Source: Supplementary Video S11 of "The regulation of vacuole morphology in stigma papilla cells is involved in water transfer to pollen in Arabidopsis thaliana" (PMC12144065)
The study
Papilla cells are the long cells on the stigma that receive pollen and supply it with water. The authors film vacuoles in living papilla cells with and without pollen, after chemical treatments and in a mutant, and measure pollen hydration.

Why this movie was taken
It shows an unpollinated papilla cell of the rop2-1 mutant, which lacks normal function of the GTPase ROP2, a negative regulator of pollen hydration known from earlier work. A companion movie shows a pollinated mutant cell. Green is GFP targeted to the tonoplast (the vacuole membrane), expressed from the stigma-specific AtS1 promoter (AtS1pro-TTS::GFP). Single panel, cell tip at the top. Confocal imaging of an excised pistil set in agar; probably the medial slice of a z-stack (the paper states this for its figures). One frame every 10 s, clock 0 to 590 s. Scale bar 10 µm.

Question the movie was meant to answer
How do vacuole shape and arrangement behave over about 10 min in a rop2-1 papilla cell without pollen?

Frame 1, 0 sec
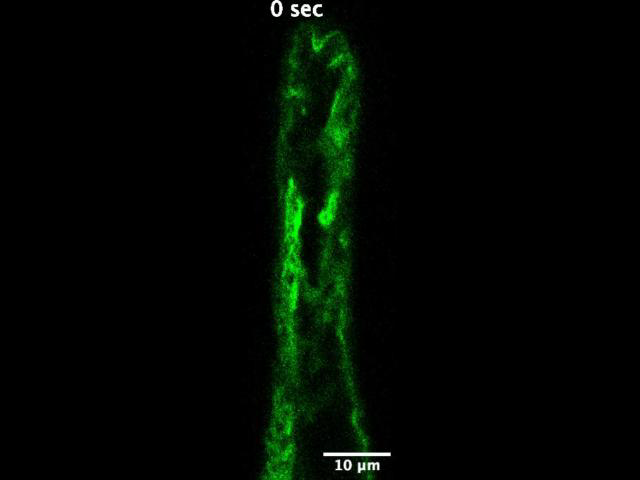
A stigma papilla is a single elongated cell that meets pollen at its outer surface and supplies the water a dry grain needs. Its vacuole stores much of that water and supports turgor, while cytoplasm occupies the space between the tonoplast and the cell wall and in strands crossing the vacuole. In plant cells generally, actin and myosin drive streaming that continually reshapes these strands and the tonoplast. ROP2, a small GTPase switch, is known to restrain pollen hydration, and ROPs elsewhere regulate actin and membrane traffic. The movie therefore asks how the vacuole behaves in a *rop2-1* cell before any pollen makes demands on it.

At the start, this cell's vacuolar system is already subdivided. TTS::GFP outlines elongated, unlabelled spaces along the cell's axis, probably vacuole lumens, although cytoplasm would also be dark with this membrane marker. Along one flank the tonoplast forms a dense mesh about 20 µm long, suggesting small or narrow compartments packed together. Opposite it lies a bright rod with a rounded end, perhaps a fold or small tubular vacuole where membranes double up. The tonoplast also bends sharply beneath the tip. One frame cannot show whether these structures are moving, nor whether they result from the mutation.

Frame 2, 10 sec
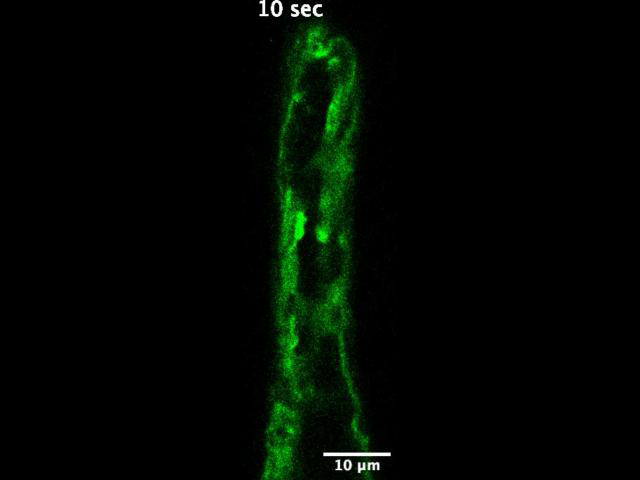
The tonoplast is highly mobile in this unpollinated cell: it reorganises within 10 s while its outermost outline stays the same. Pollen contact is therefore not needed to set it moving. The flank mesh has lost most of its sharp internal outlines, and its brightest inner strip, already present at the start, remains as a compact, intensely labelled body about 4 µm long, where membrane is probably folded or stacked. Opposite, the rod has been replaced by a rounded spot about 2 µm nearer the cell base. If it is the same structure, it has slid basally and either shortened or tilted out of the optical section. The unlabelled space between them has broadened toward the base, and the sharp bend under the tip has become a small loop.

This speed suits cytoplasmic streaming, with actin and myosin probably dragging and folding the tonoplast. Growth or bulk water loss would be expected to alter that outline. A single slice cannot separate fusion of the small compartments from their drift out of focus.

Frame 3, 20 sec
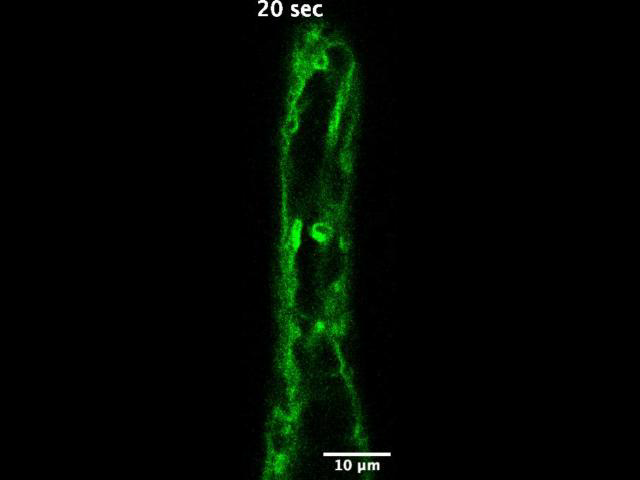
The tonoplast is folding into small, closed-looking profiles while the main unlabelled spaces persist. The rounded spot beside the mid-cell space now appears as a bright ring about 2.5 µm across with a dark centre, at almost the same level. The spot at 10 s was therefore probably a hollow body cut near its edge rather than a solid membrane clump. Smaller rings appear beneath the tip and along the adjacent flank, the latter about 4 µm basal to the spot seen there before; if they are the same body, it moved at about 0.4 µm/s, well within streaming speeds.

The rings could be small vacuoles, cross-sectioned tubules, or tonoplast folded into the lumen. Their brightness fits doubled membrane, as in the "bulbs" of other Arabidopsis cells, where GFP sticking to itself may promote such folding (PMC4411111). Meanwhile the compact flank body slides only about 2 µm basally, so membrane moves at different speeds in different places: actin probably pulls some regions harder than others.

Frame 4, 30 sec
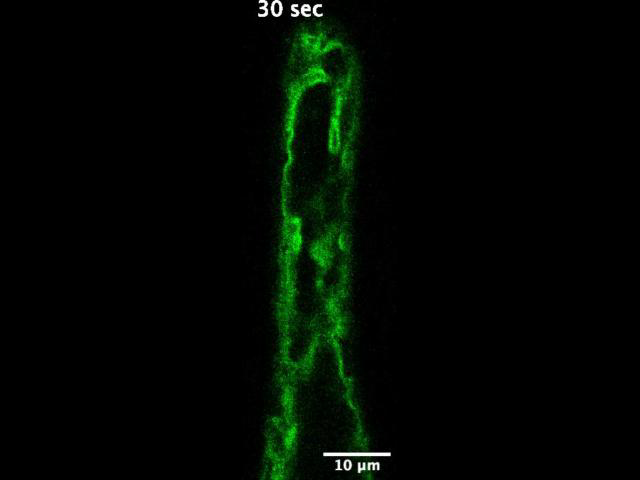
The tonoplast keeps exchanging small folds while the large compartments stay in place. Beneath the tip, the two small rings are gone and a continuous membrane now arches over the upper space. The rings may have opened into this membrane or left the optical section. Across the space, the bright strand resolves into two membranes joined by a rounded basal end, less than 2 µm wide: a narrow tubule or a fold enclosing a sliver of cytoplasm.

At mid-cell, the ring gives way to a broader, dimmer patch about 3 µm more basal; if it is the same body, it probably slid and tilted so that its membrane is cut obliquely. The compact flank body widens, with a dimmer interior and a bright lumen-facing edge, so it may be a flattened pocket rather than solid stacked membrane.

Basally, a curved membrane now outlines the rounded end of the mid-cell space, separating it from the wider space below. Cytoplasm probably bridges the cell there, although the two spaces could still connect outside this slice.

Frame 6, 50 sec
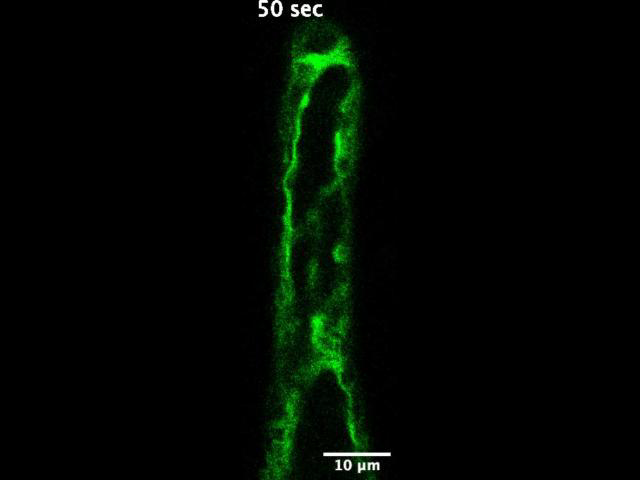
The upper vacuolar space becomes one open lumen toward the tip as tonoplast folds withdraw. By 50 s the shelf beneath the tip is gone, and the upper space runs into the former pocket above it, ending in a smooth dome under a thick, bright membrane band. The arch at 30 s was therefore probably an incomplete fold, since a gap already lay beside its free end, so this need not be vacuole fusion.

The compact flank body thins and then disappears, leaving a smooth membrane line; its apparent anchoring was temporary. It may have unfolded into the surface or left the slice.

The mid-cell patch, if one body, slides about 10 µm basally in 20 s, first near 0.7 µm/s and then slower, until bright membrane gathers at the bridge over the basal space. Actomyosin transport probably carries it there. A small body on the flank opposite the lost one moves only 1–2 µm, so the motion remains local. The bridge persists, its lower edge settling basally, while the cell outline holds steady.

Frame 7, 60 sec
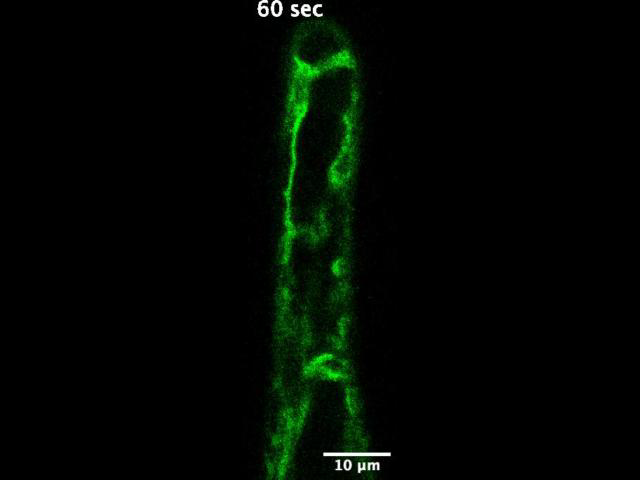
The tonoplast keeps exchanging folds for open pockets, and the membrane separating the tip from the main lumen now bends. The thick band sags basally by about 1-2 µm on one side, so the unlabelled space in the tip looks rounder and more clearly bounded. That space could be a small vacuole, cytoplasm or the nucleus, since this marker leaves all three dark. Below the band, the upper lumen widens toward one flank, probably displacing cytoplasm there.

On the opposite flank, the narrow double-membrane fold opens into a teardrop about 3 µm wide, or tilts to show a wider section. The small ring just basal to it slides about 2 µm further down. At the bridge, the gathered membrane resolves into a lens-shaped profile about 6 µm across with a dark centre, so it was probably a flattened pocket rather than solid stacked membrane. A curved membrane now reaches across mid-cell, partly closing off the upper lumen in this slice. With the cell outline steady, streaming forces remain the likeliest cause.

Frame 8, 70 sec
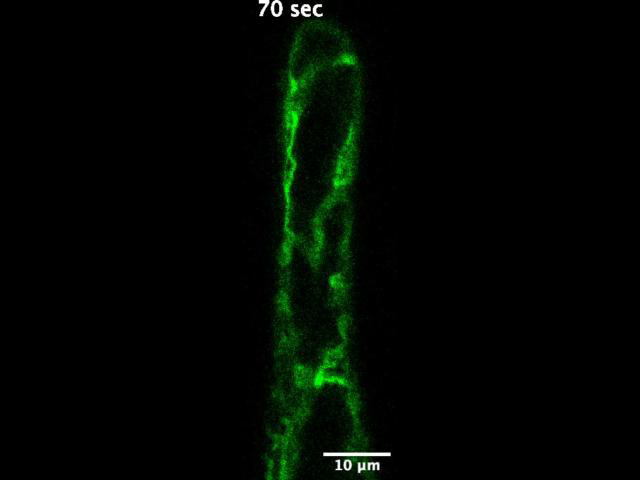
The tonoplast is redividing the upper lumen along the cell's length. A strand about 12 µm long now runs from the base of the former teardrop to the mid-cell membrane, setting off a narrow unlabelled space along that flank. It probably extends or swings into this slice as streaming cytoplasm pulls on it; the slice cannot show whether that space is a separate vacuole. The teardrop itself has narrowed to a filled-looking spindle.

Beneath the tip, the sagging band becomes a faint, oblique arch. One attachment slides about 3 µm basally while the other holds, so the sheet has probably tilted rather than lost membrane, and its earlier thickness may have been partly a slanted cut.

The opposite tonoplast, previously smooth, develops small kinks, so it is locally slack or being pulled. The small flank ring drifts another 2 µm basally, at about 0.2 µm/s, and the lens at the bridge flattens or tilts into an angular fold. With the cell outline little changed, internal rearrangement still fits better than bulk water loss.

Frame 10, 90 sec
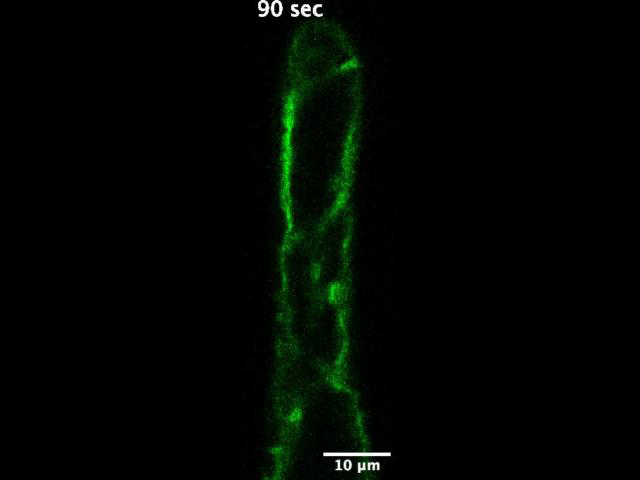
The tonoplast breaks the strand seen at 70 s but draws a new floor almost across the upper lumen. The strand is interrupted within 10 s, leaving an isolated spot that, if it is one body, slides about 5 µm basally by 90 s and dims. It was therefore more likely a passing fold or tubule than the start of lasting subdivision, though part of it may have left the slice. By 90 s the sheet on the same flank reaches about 5 µm further, obliquely toward the short mid-cell membrane opposite, leaving only a hazy gap. Streaming has probably pulled it across, although tilt would look similar.

The basal bridge weakens. Its bright fold shortens toward one flank and fades, while membrane on the opposite side moves about 6 µm basally, near 0.2 and then 0.4 µm/s. Only haze now spans the cell here, so the mid-cell and basal spaces may connect, but vacuole fusion is not shown.

The kinked flank tonoplast straightens and thickens, probably pulled taut with some membrane doubled or tilted. The small ring slows to about 0.1 µm/s. Such different speeds in one cell, within a steady outermost tonoplast, fit local actomyosin-driven streaming better than whole-cell drift.

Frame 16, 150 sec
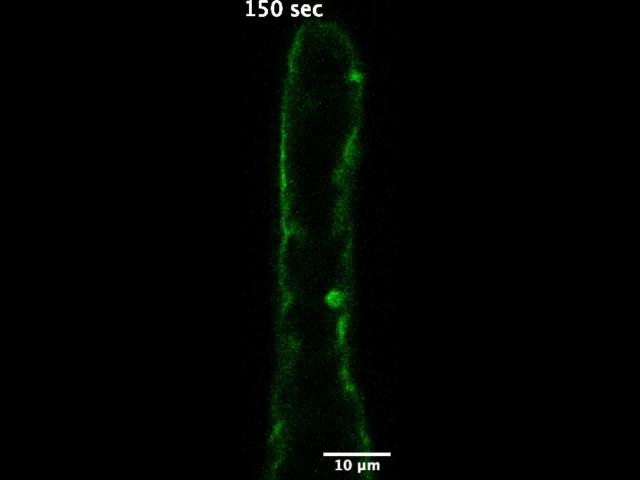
The vacuolar space now looks like one long, nearly undivided lumen, as its partitions withdraw to the cell's flanks in stages. The arch over the basal space fades by about 110-120 s, leaving tonoplast lying along the flank. The membrane closing the upper lumen at mid-cell is still continuous near 110 s, then shrinks to a persistent stub. Last, the oblique band beneath the tip shortens to a spot about 2 µm wide. With no boundary left there, the tip space is less likely to be a nucleus and more likely lumen, though partitions may persist outside this slice.

The thick flank tonoplast thins from its tipward end, its bright edge sliding basally at about 0.1 µm/s. This suggests doubled or tilted membrane flattening, rather than simple tautening. Bleaching is not the main cause, since the small ring keeps its brightness over the same minute.

That ring becomes a rounder, more filled-looking body and moves little more than 1 µm, so it is probably tethered, perhaps to cortical actin, or lies outside active streaming. The steady outermost tonoplast suggests membrane rearrangement without major swelling.

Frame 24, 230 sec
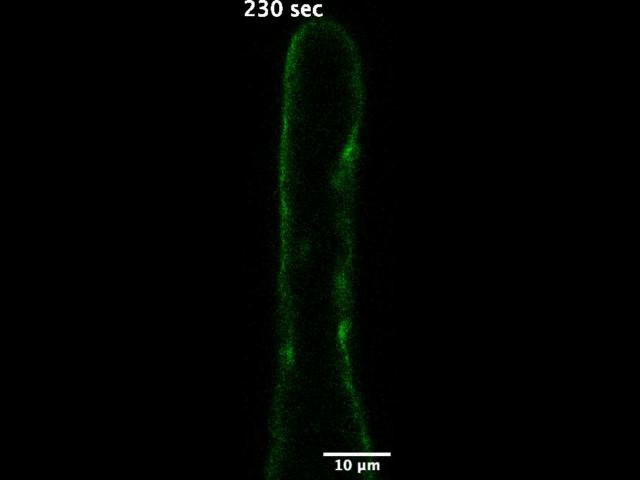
The tonoplast settles into a calmer phase: the lumen stays open from tip to base for 80 s, with no new partition crossing this slice. The last fold remnants are cleared: the spot beneath the tip fades into the flank membrane, and the mid-cell stub is lost between 160 and 180 s, leaving a faint haze in the lumen that may be membrane outside focus.

The bright round body changes most. After holding still until 160 s, it dims, moves about 2.5 µm tipward and becomes an elongated smear against the flank. It is probably flattening into the tonoplast or partly leaving the slice, so any tether was temporary. A patch on the opposite flank meanwhile compacts and creeps 1–2 µm basally, which argues against whole-cell drift.

The thickened upper flank membrane goes on clearing. Its bright stretch retreats about 8 µm from the tipward end between 150 and 180 s, and the remaining patch slides basally near 0.15 µm/s until about 200 s, then fades to a thin, even tonoplast. A bright body on the basal flank keeps its brightness, so this dimming probably reflects folds flattening or leaving the slice rather than bleaching. Streaming forces have probably eased, and the steady outermost tonoplast gives no sign of major water loss.

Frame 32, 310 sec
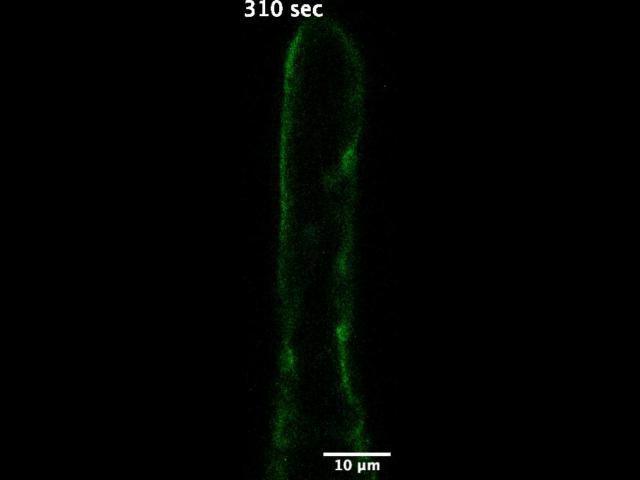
The calm proves regional: the tonoplast near the cell base starts bending again, while the upper lumen stays open and undivided in this slice. The basal flank membrane, nearly straight until about 270 s, develops an elbow by 280 s. By 310 s the bend lies about 2 µm more basal, and the membrane below it zigzags, with a patch displaced about 1 µm into the lumen. Membrane signal also gathers on the opposite basal flank. Streaming cytoplasm is probably accumulating and pushing the tonoplast inward in places, though tilting of the sheet would look similar. A very faint haze between the two patches could be a fold just outside focus; no partition has formed.

Just above the elbow, the bright flank body moves less than 0.5 µm, so the bending is local, perhaps because membrane there is held. The smear left by the former round body persists and creeps almost 3 µm tipward, near 0.035 µm/s, while the bright patch above it creeps about 1 µm basally, with a dim lobe extending slightly into the lumen. These opposite movements on one flank rule out simple drift: slow transport continues, with no clear swelling or shrinkage of the cell.

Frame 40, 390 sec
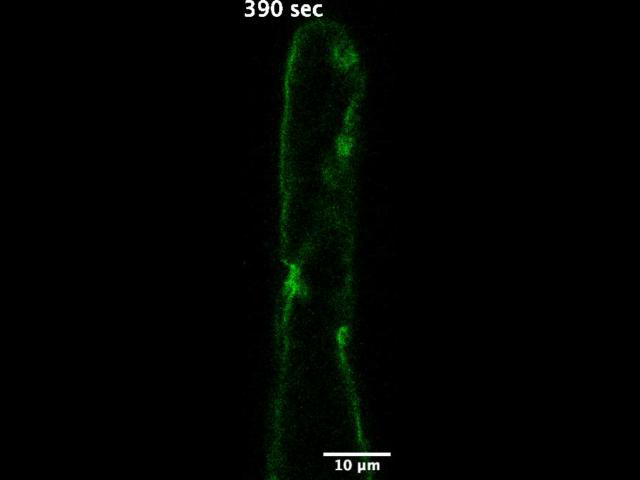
The vacuole leaves its calm phase and is partitioned again as tonoplast moves tipward, reversing the mostly basal drift seen earlier. Around 350 s, diffuse membrane on the basal flank gathers into a bright spindle drawn into the lumen. By 360 s it forks, and its junction climbs about 8 µm by 390 s, near 0.2 µm/s. A hazy oblique sheet spans the lumen by 380 s, then fades to a faint arch, so separate compartments are not shown. On the opposite flank, a patch speeds up from about 0.1 to 0.3 µm/s before spreading into the lumen near 360 s.

Actomyosin probably hauls these membranes, with cytoplasm filling the fork. The basal zigzag meanwhile straightens, perhaps as tension takes up slack. The body above it stays put but resolves into a hook around a dark centre, so it is probably a curled fold or pocket. Beneath the tip, a mottled, ring-like profile about 4 µm wide appears between 380 and 390 s, folded in place or carried into focus. The cell outline remains steady, so remodelling still needs neither pollen nor obvious volume change.

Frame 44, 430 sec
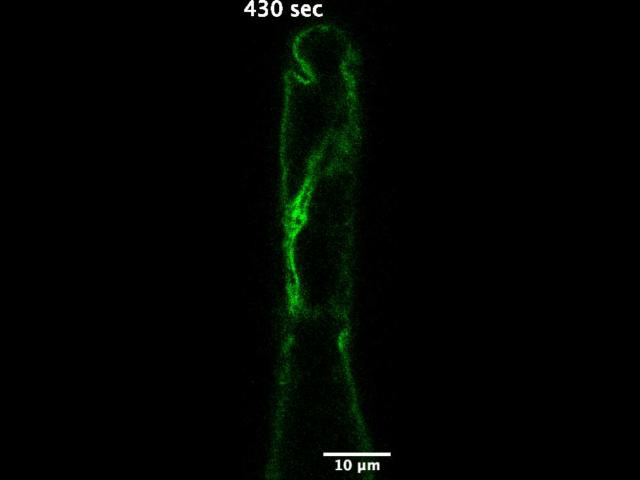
The tonoplast is now being remodelled at the tip and mid-cell together. The flank fork climbs about another 10 µm by 420 s, near 0.3 µm/s, then stalls, while its basal end stays near its starting level. The membranes between therefore lengthen into a bundle, and by 430 s an oblique extension reaches toward the opposite flank. Paired membranes with a dark core suggest a cytoplasmic strand or flattened tubule, probably drawn out by actomyosin. The knot along it holds small dark pockets. A faint band also crosses the lumen at the bundle's base, but sealed compartments are not shown.

Under the tip, the smooth dome buckles at both shoulders from 410 s, briefly narrows to a cone, then folds about 4 µm inward, leaving a rounded lobe with a neck. Cytoplasm probably collects in the shoulders. Because the wall is unlabelled, the "steady outline" in earlier notes was really peripheral tonoplast and cannot exclude small volume changes. The basal hook barely moves, arguing against whole-cell drift.

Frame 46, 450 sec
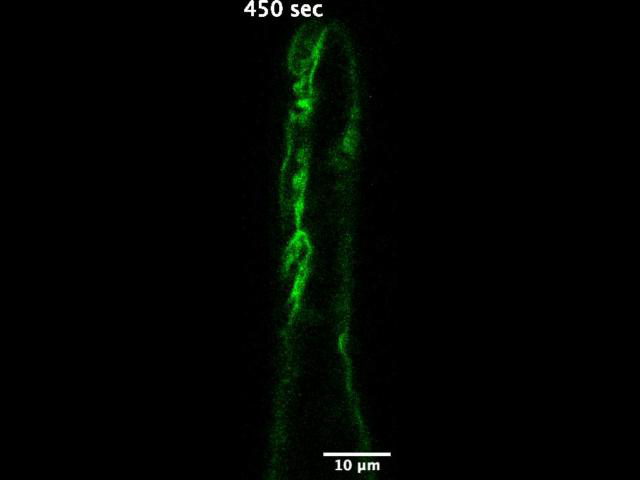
The tonoplast is gathering its folds along one flank, leaving the main lumen open beside them from tip to base. The oblique extension disappears by 440 s, leaving a blunt loop. If the knot is one body, it slides about 5 µm basally, near 0.5 µm/s, reversing the earlier climb. By 450 s the bundle lies along the cell's axis as a beaded strand above an inverted-V fork, so the membrane is probably pulled from both ends and pinched into pockets, or tilting through focus.

The tip infold also moves about 3 µm basally by 440 s, thickening into a wedge. Its inner membrane then straightens, cutting off a rounded profile about 4 µm wide against the flank, while the opposite shoulder smooths. That shoulder therefore holds membrane-bounded pockets, perhaps small vacuoles, rather than cytoplasm alone as I suggested. Streaming cytoplasm has probably swept into this flank. The basal hook stays put, and the faint band at the bundle's base fades without dividing the lumen.

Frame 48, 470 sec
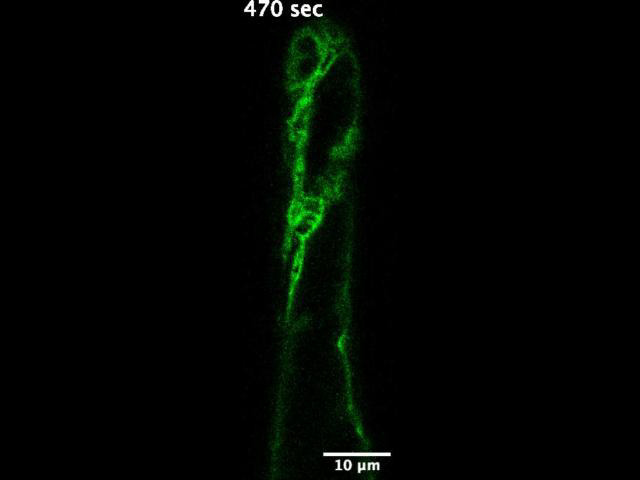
The tonoplast gathered on one flank is spreading back across the cell, so the open lumen is being subdivided again. At the tip, the membrane that seemed to cut off a rounded pocket retreats about 5 µm into a curled hook by 460 s, and the pocket runs into the tip space. It was therefore probably a fold open at one end, not the separate small vacuole I suggested. By 470 s a new ring about 4-5 µm wide occupies that shoulder, and paired membranes cross to the opposite one, perhaps enclosing a cytoplasmic strand.

At mid-cell, the fork first packs into a dense knot, then resolves into a ladder of small pockets about 5 µm across. Streaming cytoplasm has probably compressed and then spread the folds, though tilt could contribute. Diffuse membrane from the opposite flank extends obliquely to meet this cluster, nearly enclosing the upper lumen in this slice, although its connections outside the slice are unknown. The basal hook stays put, so remodelling remains local.

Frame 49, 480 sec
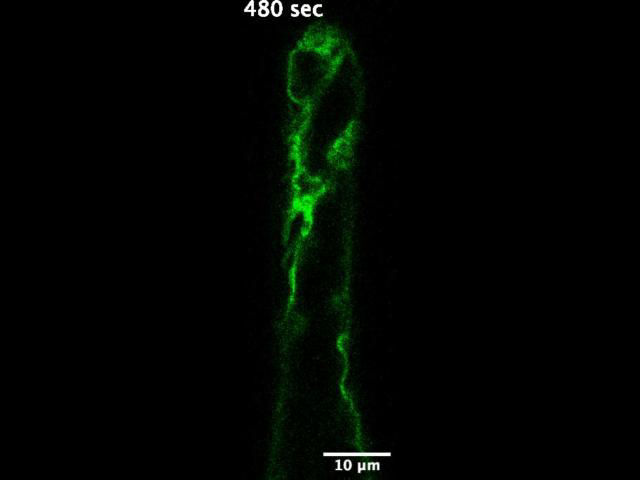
The tonoplast breaks the brief link across mid-cell, so the upper lumen again opens basally in this slice. Membrane that reached obliquely from the opposite flank withdraws into a compact, mesh-like cluster about 4 µm wide, while the ladder beside it collapses into a dense, forked knot beneath one remaining pocket. The near-enclosure at 470 s was therefore a passing contact between folds, or a sheet tilting through focus, not a lasting partition. Actomyosin probably bunches these membranes on both flanks.

At the tip, the ring's outline shifts about 3 µm basally and broadens to about 7 µm, with mottled membrane filling the dome above. If it is the same body, it was probably pushed down and cut nearer its widest level; swelling or joining a neighbouring pocket is also possible.

The basal hook holds its place, but the tonoplast below it buckles about 1 µm into the lumen, so slack or cytoplasm is again collecting there.

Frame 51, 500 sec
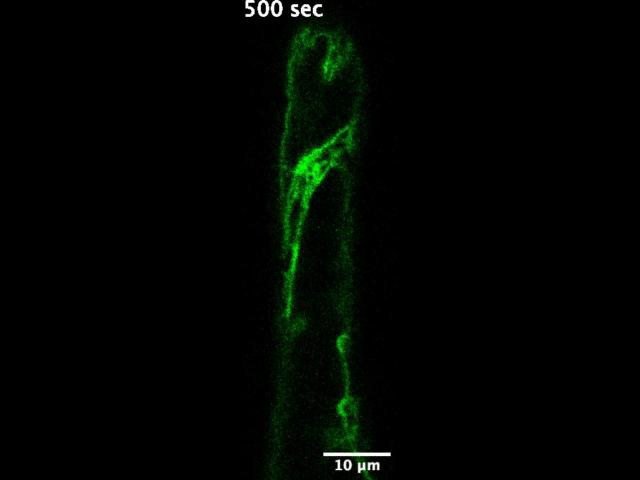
The tonoplast clears the tip while building a thick bridge across mid-cell. By 490 s the ring beneath the tip has lost its basal edge, and by 500 s the oblique membrane beside it has shortened to a hanging, hooked finger, leaving one broad upper lumen. The ring was therefore probably a pocket bounded by an incomplete fold, although vacuole fusion or membrane leaving the slice could look similar.

At mid-cell, the two flank clusters join by 490 s and compact into a mesh enclosing small dark pockets. The knot climbs about 5 µm, near 0.25 µm/s, while the opposite attachment holds and the bridge's tipward edge straightens. Actomyosin is probably pulling the folds tight around a cytoplasmic strand. A narrow gap now separates the mesh from the flank tonoplast, so the upper lumen may extend past it.

Near the base, the buckle gives way to a ring about 3 µm wide, roughly 3 µm more basal, probably curled from slack membrane. The hook above it still holds.

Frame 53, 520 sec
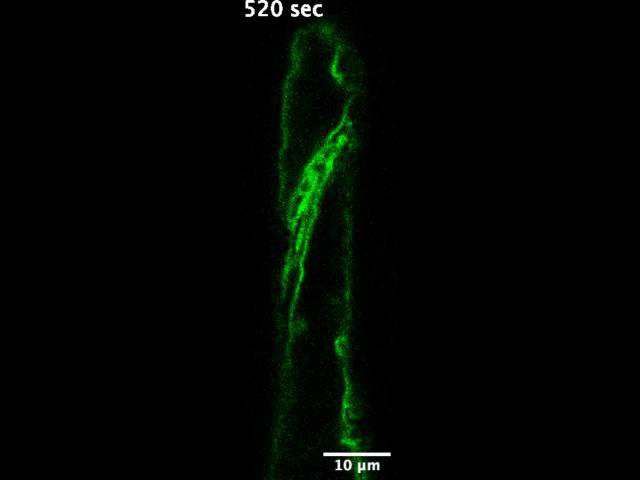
The tonoplast bridge at mid-cell is drawn out along the cell's axis into a long bundle. By 510 s the mesh loosens around a dark pocket about 3 µm wide. By 520 s it is a spindle of roughly parallel membranes with small pockets between them, tilted more steeply across the cell. Actomyosin probably pulls the folds lengthwise while cytoplasm flows between them, although a tilting sheet would look similar.

Beside the bundle, the flank tonoplast curves in to meet it, closing the upper lumen in this slice. That weakens my suggestion that the lumen continued past the mesh, though it may connect elsewhere. The meeting point shifts about 8 µm basally in 10 s, probably as the membranes part or realign like a zipper.

At the tip, the hanging finger flattens against its flank, then bends inward again as a short hook, while a brief curl on the opposite shoulder smooths. The basal ring collapses into a fold sliding basally at about 0.25 µm/s; the hook above stays put.

